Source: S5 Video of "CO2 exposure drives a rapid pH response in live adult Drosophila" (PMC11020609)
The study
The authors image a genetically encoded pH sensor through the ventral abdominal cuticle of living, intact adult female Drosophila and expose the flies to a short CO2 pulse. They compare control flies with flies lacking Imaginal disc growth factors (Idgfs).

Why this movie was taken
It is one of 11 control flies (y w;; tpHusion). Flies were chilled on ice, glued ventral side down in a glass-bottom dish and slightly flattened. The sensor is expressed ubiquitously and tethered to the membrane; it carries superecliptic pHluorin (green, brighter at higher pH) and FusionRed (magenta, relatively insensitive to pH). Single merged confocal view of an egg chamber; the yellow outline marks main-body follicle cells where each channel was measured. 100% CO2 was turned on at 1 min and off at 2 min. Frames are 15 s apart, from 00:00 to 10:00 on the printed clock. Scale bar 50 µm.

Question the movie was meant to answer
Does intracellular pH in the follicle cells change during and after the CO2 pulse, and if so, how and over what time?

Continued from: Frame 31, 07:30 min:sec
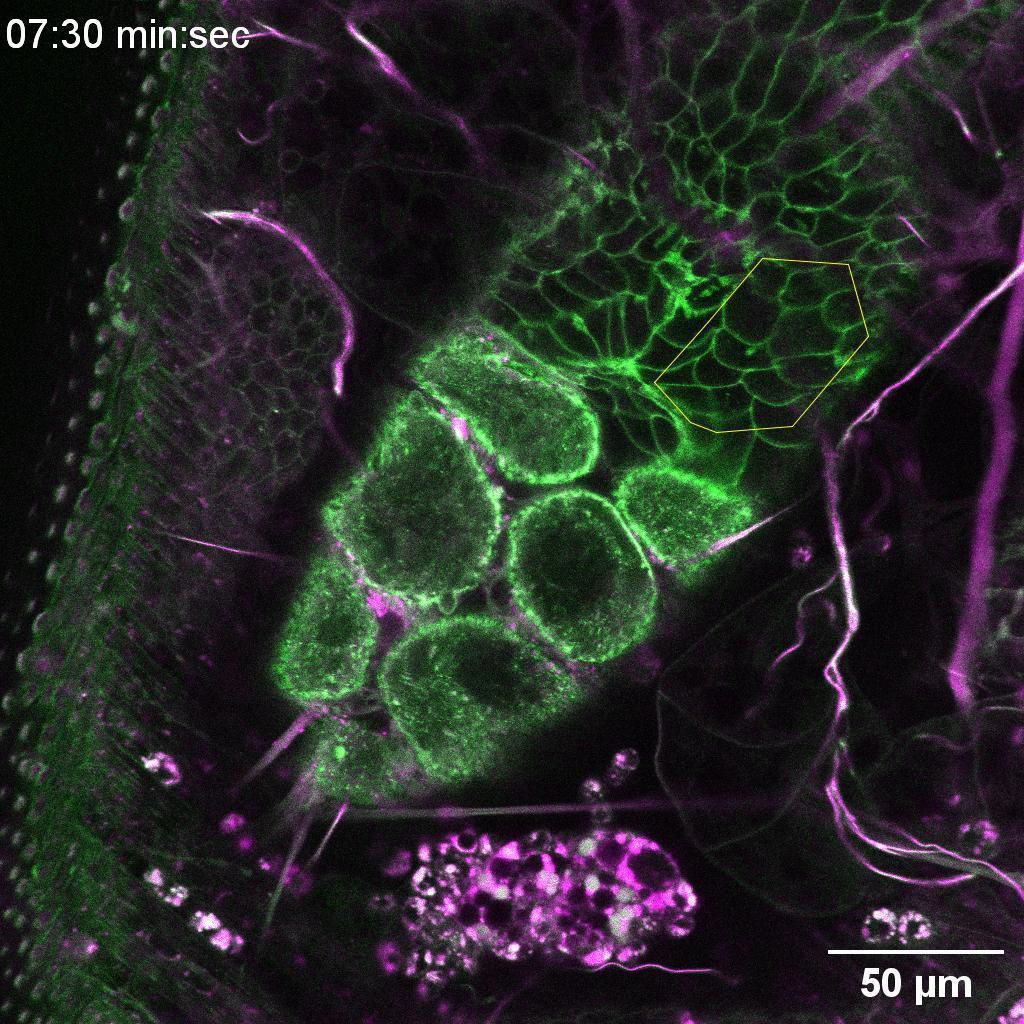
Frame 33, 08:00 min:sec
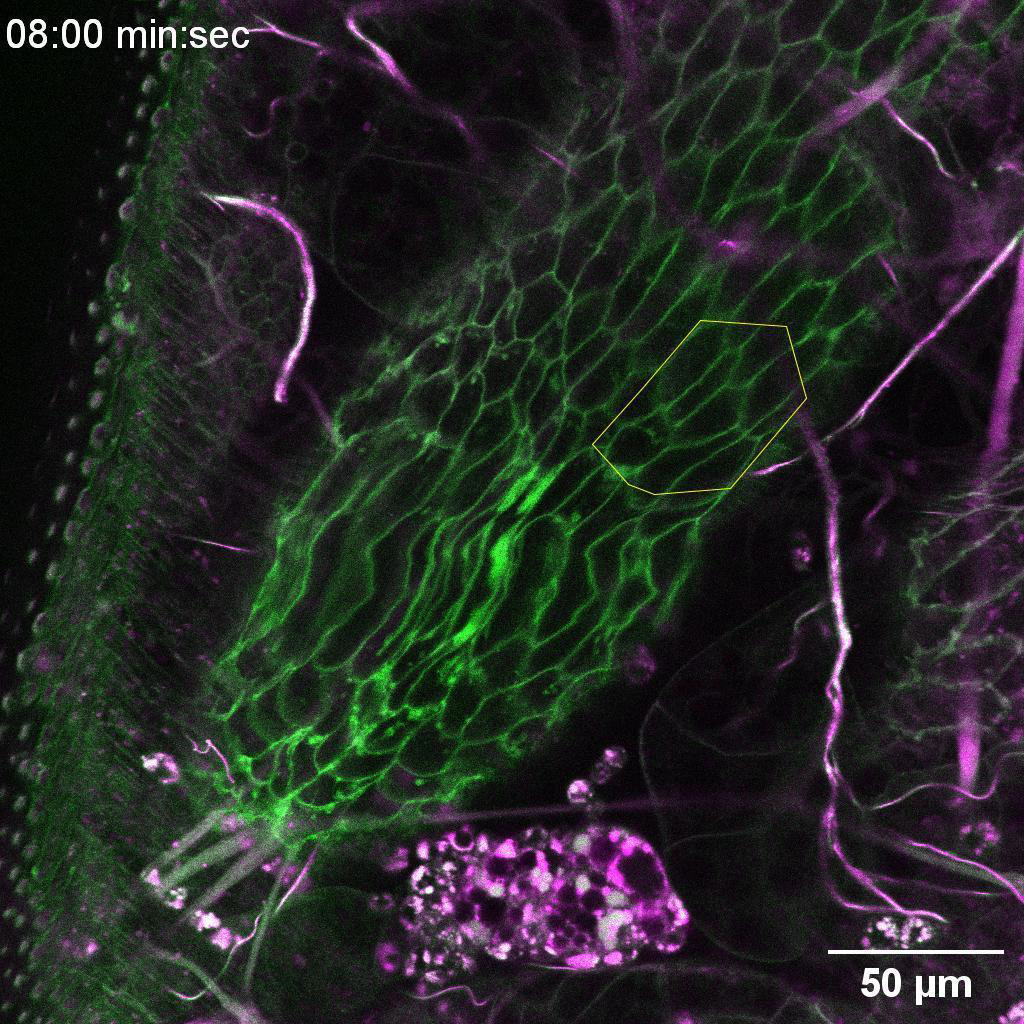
The egg chamber swings back toward its nurse-cell end. By 07:45 the junction with the nurse cells has moved roughly 35–45 µm that way. By 08:00 the chamber has travelled much further, the nurse cells have left view, and the crowded follicle cells press near the body wall. Behind them, cells look extremely long and narrow, but this band again follows the scan lines, and of all the frames this one shows the pattern most strongly. Most of the apparent stretch is therefore tissue moving along with the scan; some real strain may be hidden in it. The swing itself fits a sheath contraction, and the cells remain joined.

Dense pHluorin streaks in the elongated band are probably membranes smeared by motion or overlapping. Some main-body borders look dimmer or paler, especially along the body-wall side, perhaps from changing depth. pHluorin still dominates in the outlined patch at about the same ratio as before, so recovery persists 6 min after gas-off. The smaller-celled chamber has mostly left the plane, but what remains is above its pre-CO2 balance.

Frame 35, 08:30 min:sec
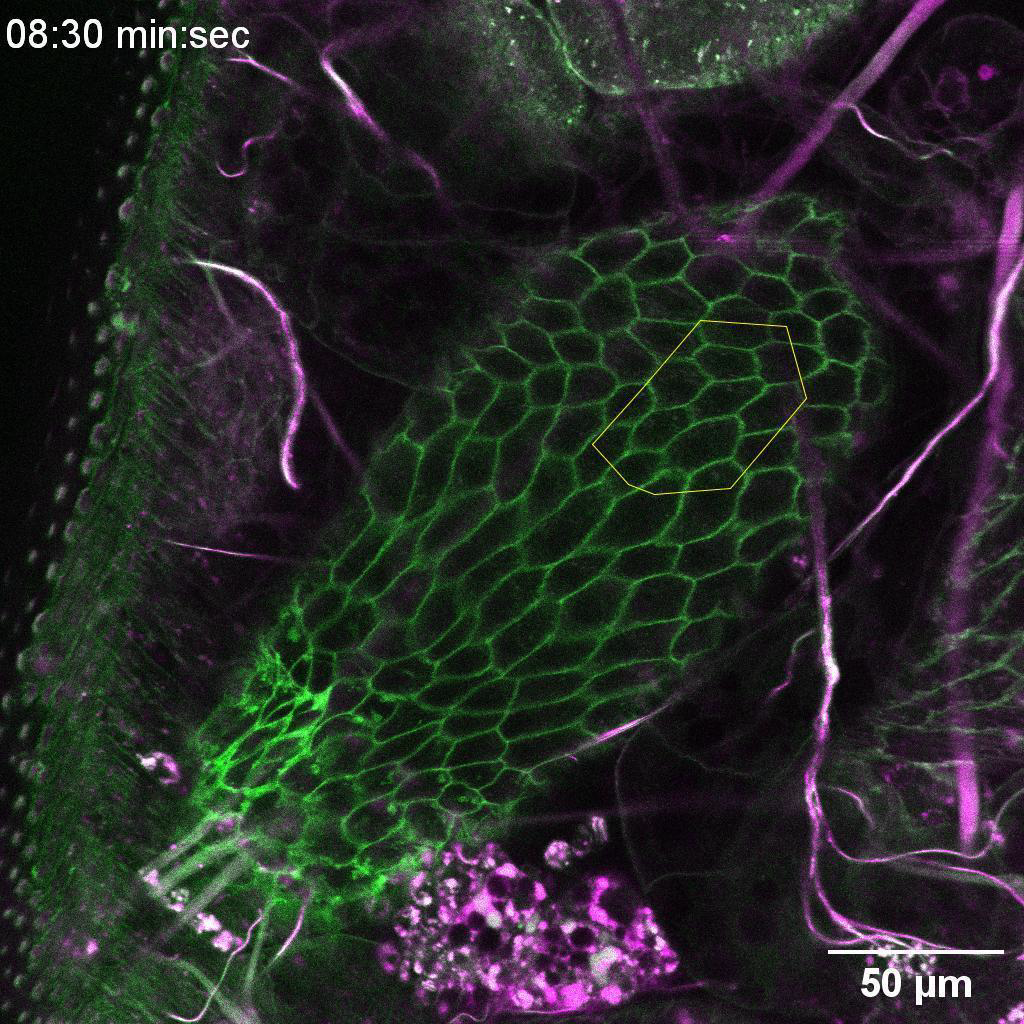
The chamber's violent movement eases, and the follicle cells regain their ordinary shapes. By 08:15 most main-body cells are fairly even polygons, while narrow cells near the nurse-cell end still form a band parallel to the scan lines, a sign that the tissue was moving as that part was recorded. By 08:30 the band has largely gone, leaving crowding mainly near the body wall. The far end has swung about 50 µm toward the nurse-cell end, although the parts of the main body that can be followed moved only about 10 µm, so the chamber may have shortened, rolled or sunk. The nearby fat body is pushed along and dented, so the chamber is probably being driven against its neighbours by a renewed sheath contraction.

pHluorin clearly dominates throughout the main body 6 min 30 s after gas-off. Borders that looked pale at 08:00 regain it as the cells shift, which supports changing depth rather than renewed acidification. A large, smooth-edged body with pHluorin-rich puncta appears beyond the far end, possibly an older chamber or egg. The smaller-celled patch near the body wall is faint and slightly FusionRed-tinged, but less so than before CO2.

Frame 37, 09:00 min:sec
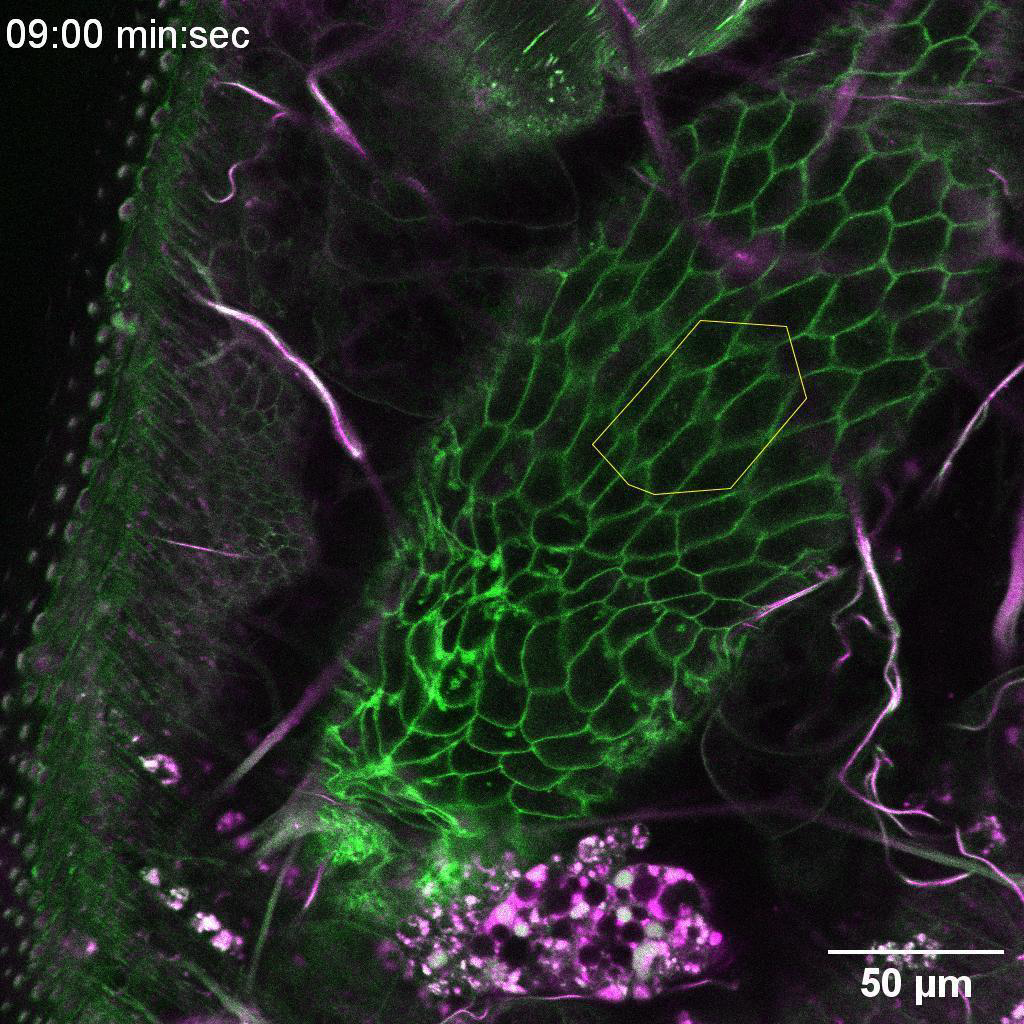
The egg chamber is driven back away from its nurse-cell end, reversing the previous swing. The epithelium travels roughly 30–35 µm in each 15 s step, and the far end extends out of view. By 08:45 main-body cells, including those in the outline, look drawn out along the chamber. By 09:00 many polar cells are broad and bow toward the pole, with bright membranes at the edge where fibrous bands converge. The 09:00 shapes are partly set by movement during the scan, so they are weak evidence for local stretch and compression, but the displacement is real. A neighbouring trachea goes slack and wavy as the tissue moves.

pHluorin still dominates across the main body 7 min after gas-off, so recovery persists, with the ratio in the outlined patch near its plateau. The smaller-celled patch re-emerges faintly with a nearly balanced signal, higher than before CO2. The pHluorin-rich puncta in the body beyond the far end are drawn into parallel streaks at 09:00, most simply because that body is jerking during the scan too.

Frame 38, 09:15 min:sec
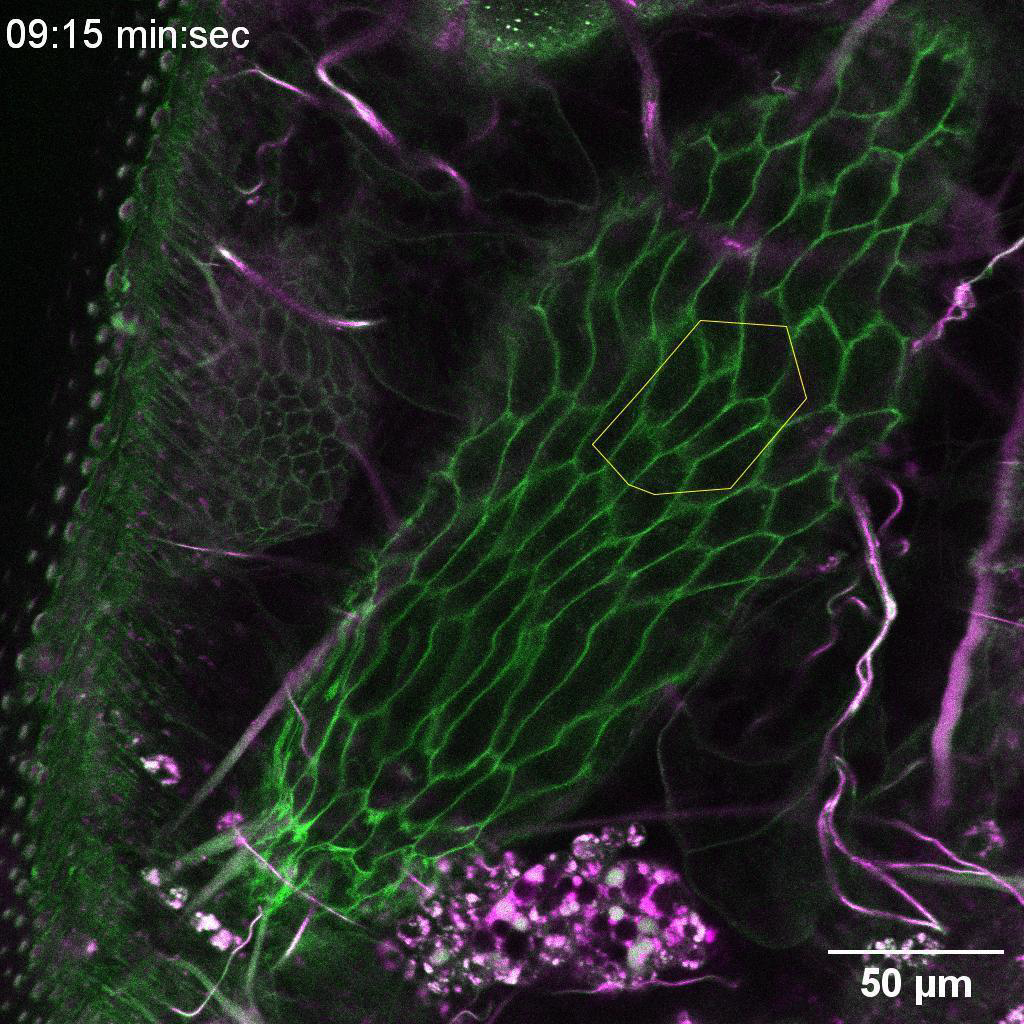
The egg chamber reverses again and is carried tens of micrometres toward its nurse-cell end. The rounded polar cells and bright membranes of 15 s ago have moved toward the body wall or left the plane, and main-body cells behind them look long and narrow. As at 08:00, this elongation follows the scan lines, so much of it is the moving tissue being drawn out by the scan, not a measured stretch. The chamber also looks slimmer and its far end is back in view. The ovariole's own muscle fibres are known to encircle it, with none running lengthwise (PMC1526757), so a circumferential squeeze is the natural action, though a new optical section contributes. The fat body barely shifts, which argues against motion of the whole abdomen. The cells stay joined.

pHluorin still dominates along main-body borders 7 min 15 s after gas-off, with no clear further gain; softer borders probably reflect depth or motion. The smaller-celled chamber is now sharper, and its outlines are nearly balanced rather than FusionRed-tinged, a ratio about half as high again as at the start, so recovery there is no longer in doubt.

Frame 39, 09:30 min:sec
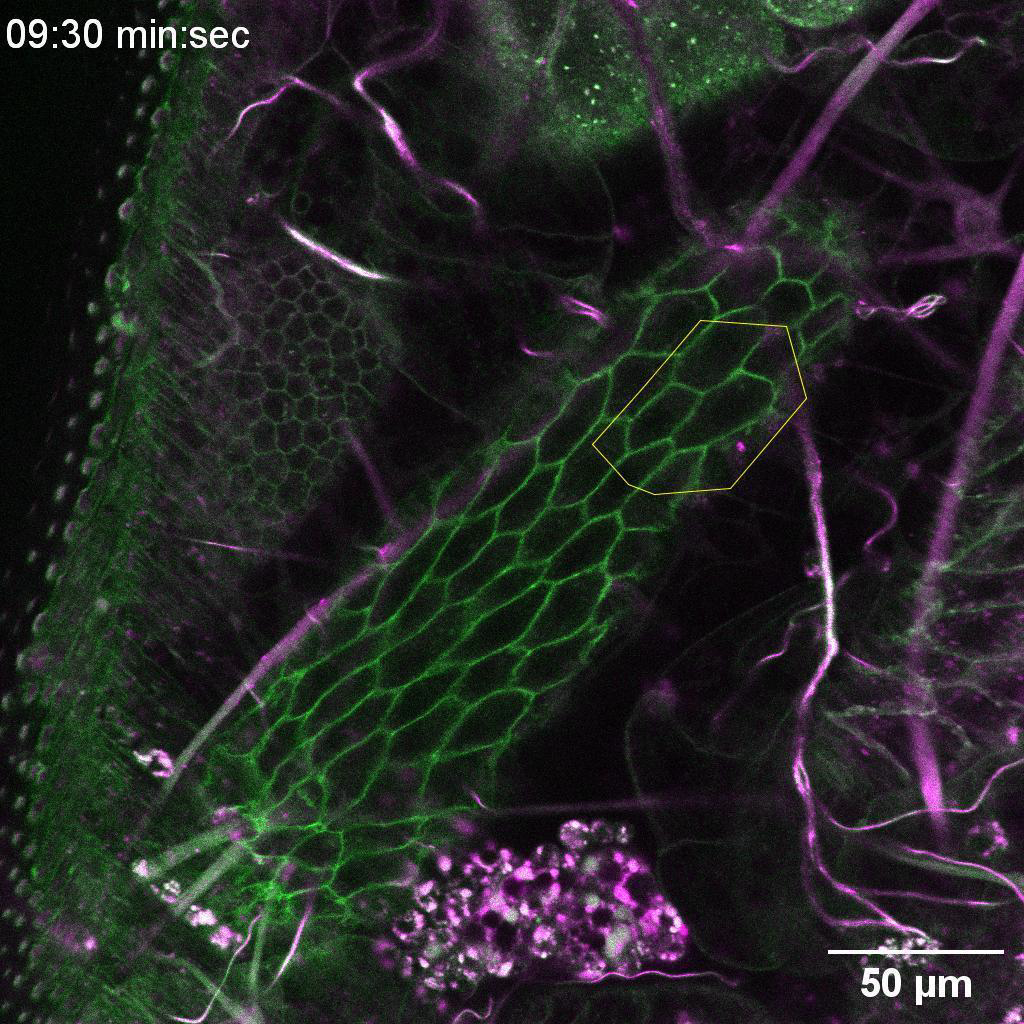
The egg chamber's far end travels roughly 60 µm toward the nurse-cell end in 15 s, while the crowded pole stays pressed near the body wall. The long, narrow cells of 09:15 become shorter, more regular polygons; movement during the scan has eased, so these are closer to the cells' true shapes. The chamber now looks both shorter and slimmer. An in-plane squeeze alone should not shrink both dimensions, so its curved surface has probably also rolled or sunk, leaving a smaller cap in the optical section. A neighbouring trachea loses some of its waves, while the fat body hardly moves, again pointing to local pulling.

pHluorin still dominates along all main-body borders 7 min 30 s after gas-off. The ratio in the outlined patch dips, but a trachea and bright FusionRed spots now lie within or beside it, so this need not mean renewed acidification. The smaller-celled chamber, crisp across more cells, is balanced or slightly pHluorin-rich, clearly above its pre-CO2 state. The punctate body beyond the far end comes further into view, smooth and lobed, with distinct dots and no fibres.

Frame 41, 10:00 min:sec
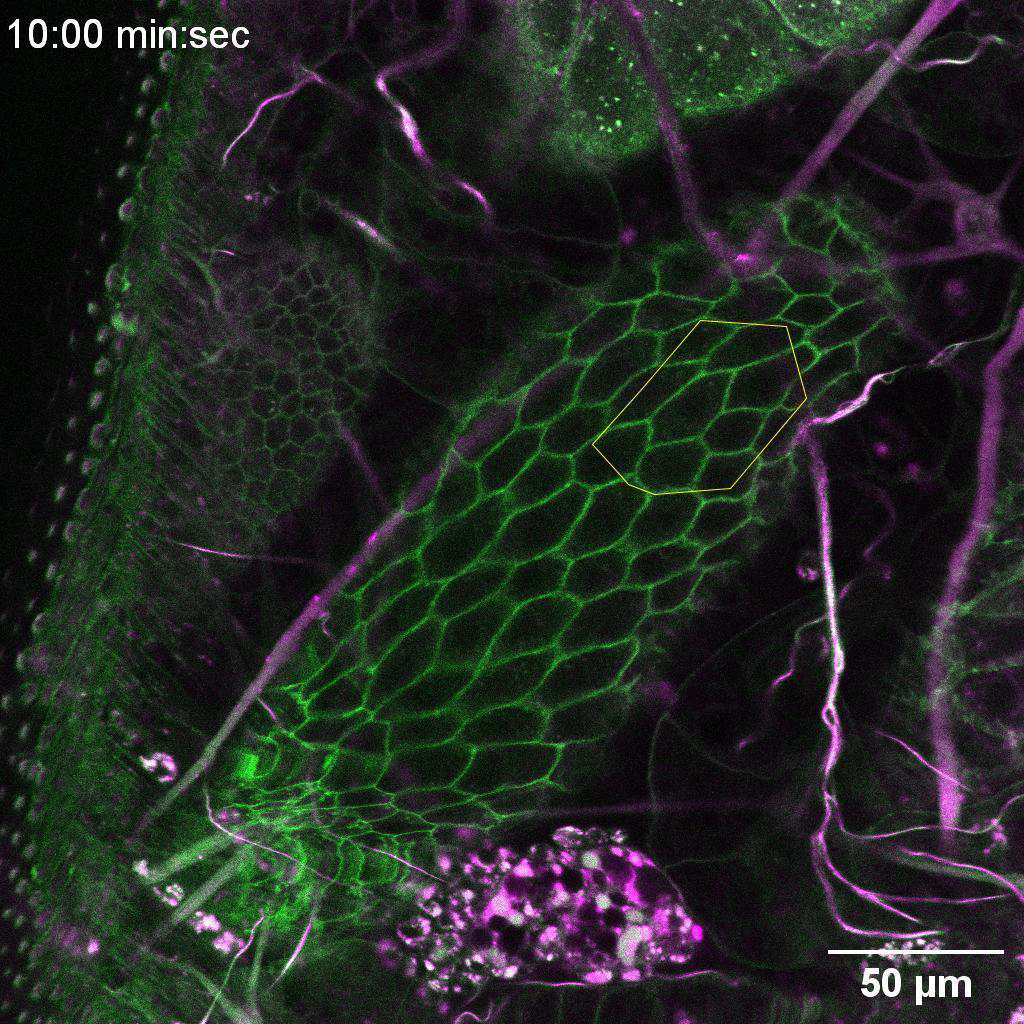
The egg chamber moves again, mostly after 09:45, sliding about 25 µm away from its nurse-cell end as more of its epithelium enters the section. Main-body cells look broader, and cells beside the nurse-cell end seem to flatten into a crease. Nested, repeated outlines there show that the tissue was twitching within a single scan, so the crease is unreliable as a shape, though good evidence of fast sheath activity. Puncta in the body beyond the far end smear into streaks at 09:45 and become dots again by 10:00, so it is probably jerking too; its identity stays open.

pHluorin dominates throughout the main body, including the outline, 8 min after gas-off. Overall, these follicle cells acidified within seconds, stayed acidic through the pulse, began recovering within about 30 s of gas-off, regained pHluorin dominance after about 2.5 min and their starting ratio after about 4 min, then held it despite strong movement. The final ratio is above the start, but FusionRed has lost intensity, so an alkaline overshoot is not shown. The smaller-celled chamber also ends above its starting ratio, so it acidified and recovered too.

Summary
The follicle cells form a joined epithelium around the germline of a chamber at about stage 11. CO2 probably reaches them through the tracheae, crosses their membranes and hydrates, releasing protons that quench pHluorin. Before the gas, pHluorin outshone FusionRed at main-body borders while the chamber lurched, probably under its contractile sheaths. A slight dip at 01:00 was followed by a sharp fall at 01:15; the ratio kept falling until about 01:45 and was lowest, about 30% of rest, as the gas went off at 02:00. Movement nearly stopped. Ovarian contractions are myogenic and the ovariole sheath lacks nerves (PMC1526757), so a direct effect on muscle is likelier than blocked nerve input.

Recovery began by 02:15–02:30. The balance tipped back toward pHluorin at about 04:15–04:30 and regained its starting ratio at about 05:45–06:15, slightly earlier near the nurse-cell end than at the far end. CO2 washout and perhaps acid export would explain this; the movie cannot separate them. Small jolts returned from about 04:15 and lurches of about 50 µm by 07:00. The dramatic creases and stretched cells lie parallel to the scan lines, so they mostly record movement during the scan, not epithelial strain.

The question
Yes: follicle-cell pH falls rapidly during CO2 and recovers over minutes. The movie answers this clearly for direction and approximate timing. Frames 00:00 and 00:45 against 01:15 show the drop; 01:45–02:00 show the low point; 02:45, 03:45, 05:00 and 06:15 show recovery, which stays evident to 10:00. Crisp borders and a steady cuticle signal at 01:15 argue against focus loss. Two other control flies show the same rapid fall, and the measured patch regains its starting ratio roughly 4 to 5.5 min after gas-off.

It answers only partly how large the pH change is and whether pH returns exactly to rest. The final ratio is about 1.3–1.5 times the start, but FusionRed lost about a quarter of its intensity, and the outline samples different cells and is repositioned. Calibrated ratios are needed. One control fly cannot show what Idgfs do.

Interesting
1. Recovery varies along the epithelium: cells near the nurse-cell end lead, and the far end regains its starting ratio within about a minute of them. Export capacity or tracheal supply could differ. Confidence is moderate to low, because membrane overlap and depth vary too. Tracking single cells in calibrated ratio stacks, with transporter or carbonic anhydrase inhibitors, would test it.

2. The smaller-celled chamber looked FusionRed-rich from the start, yet it acidified and recovered much as the large chamber did, passing its own starting ratio at about 05:15–05:30. Its low resting ratio could mean lower pH, depth or sensor maturation. It and the body wall end above where they began; rewarming after ice, an alkaline overshoot or FusionRed bleaching could explain that, and fat-body FusionRed also fades steadily. Flies imaged without CO2 would help.

3. Ovarian movement stops with CO2 and resumes before the ratio is fully back. Muscle acidification, low oxygen or CO2 itself could silence a myogenic rhythm. Timing is convincing, causality weak. Imaging labelled sheath muscle much faster than 15 s per frame, in isolated ovaries given CO2, nitrogen or a weak acid, would separate these and show whether the epithelium is truly strained.

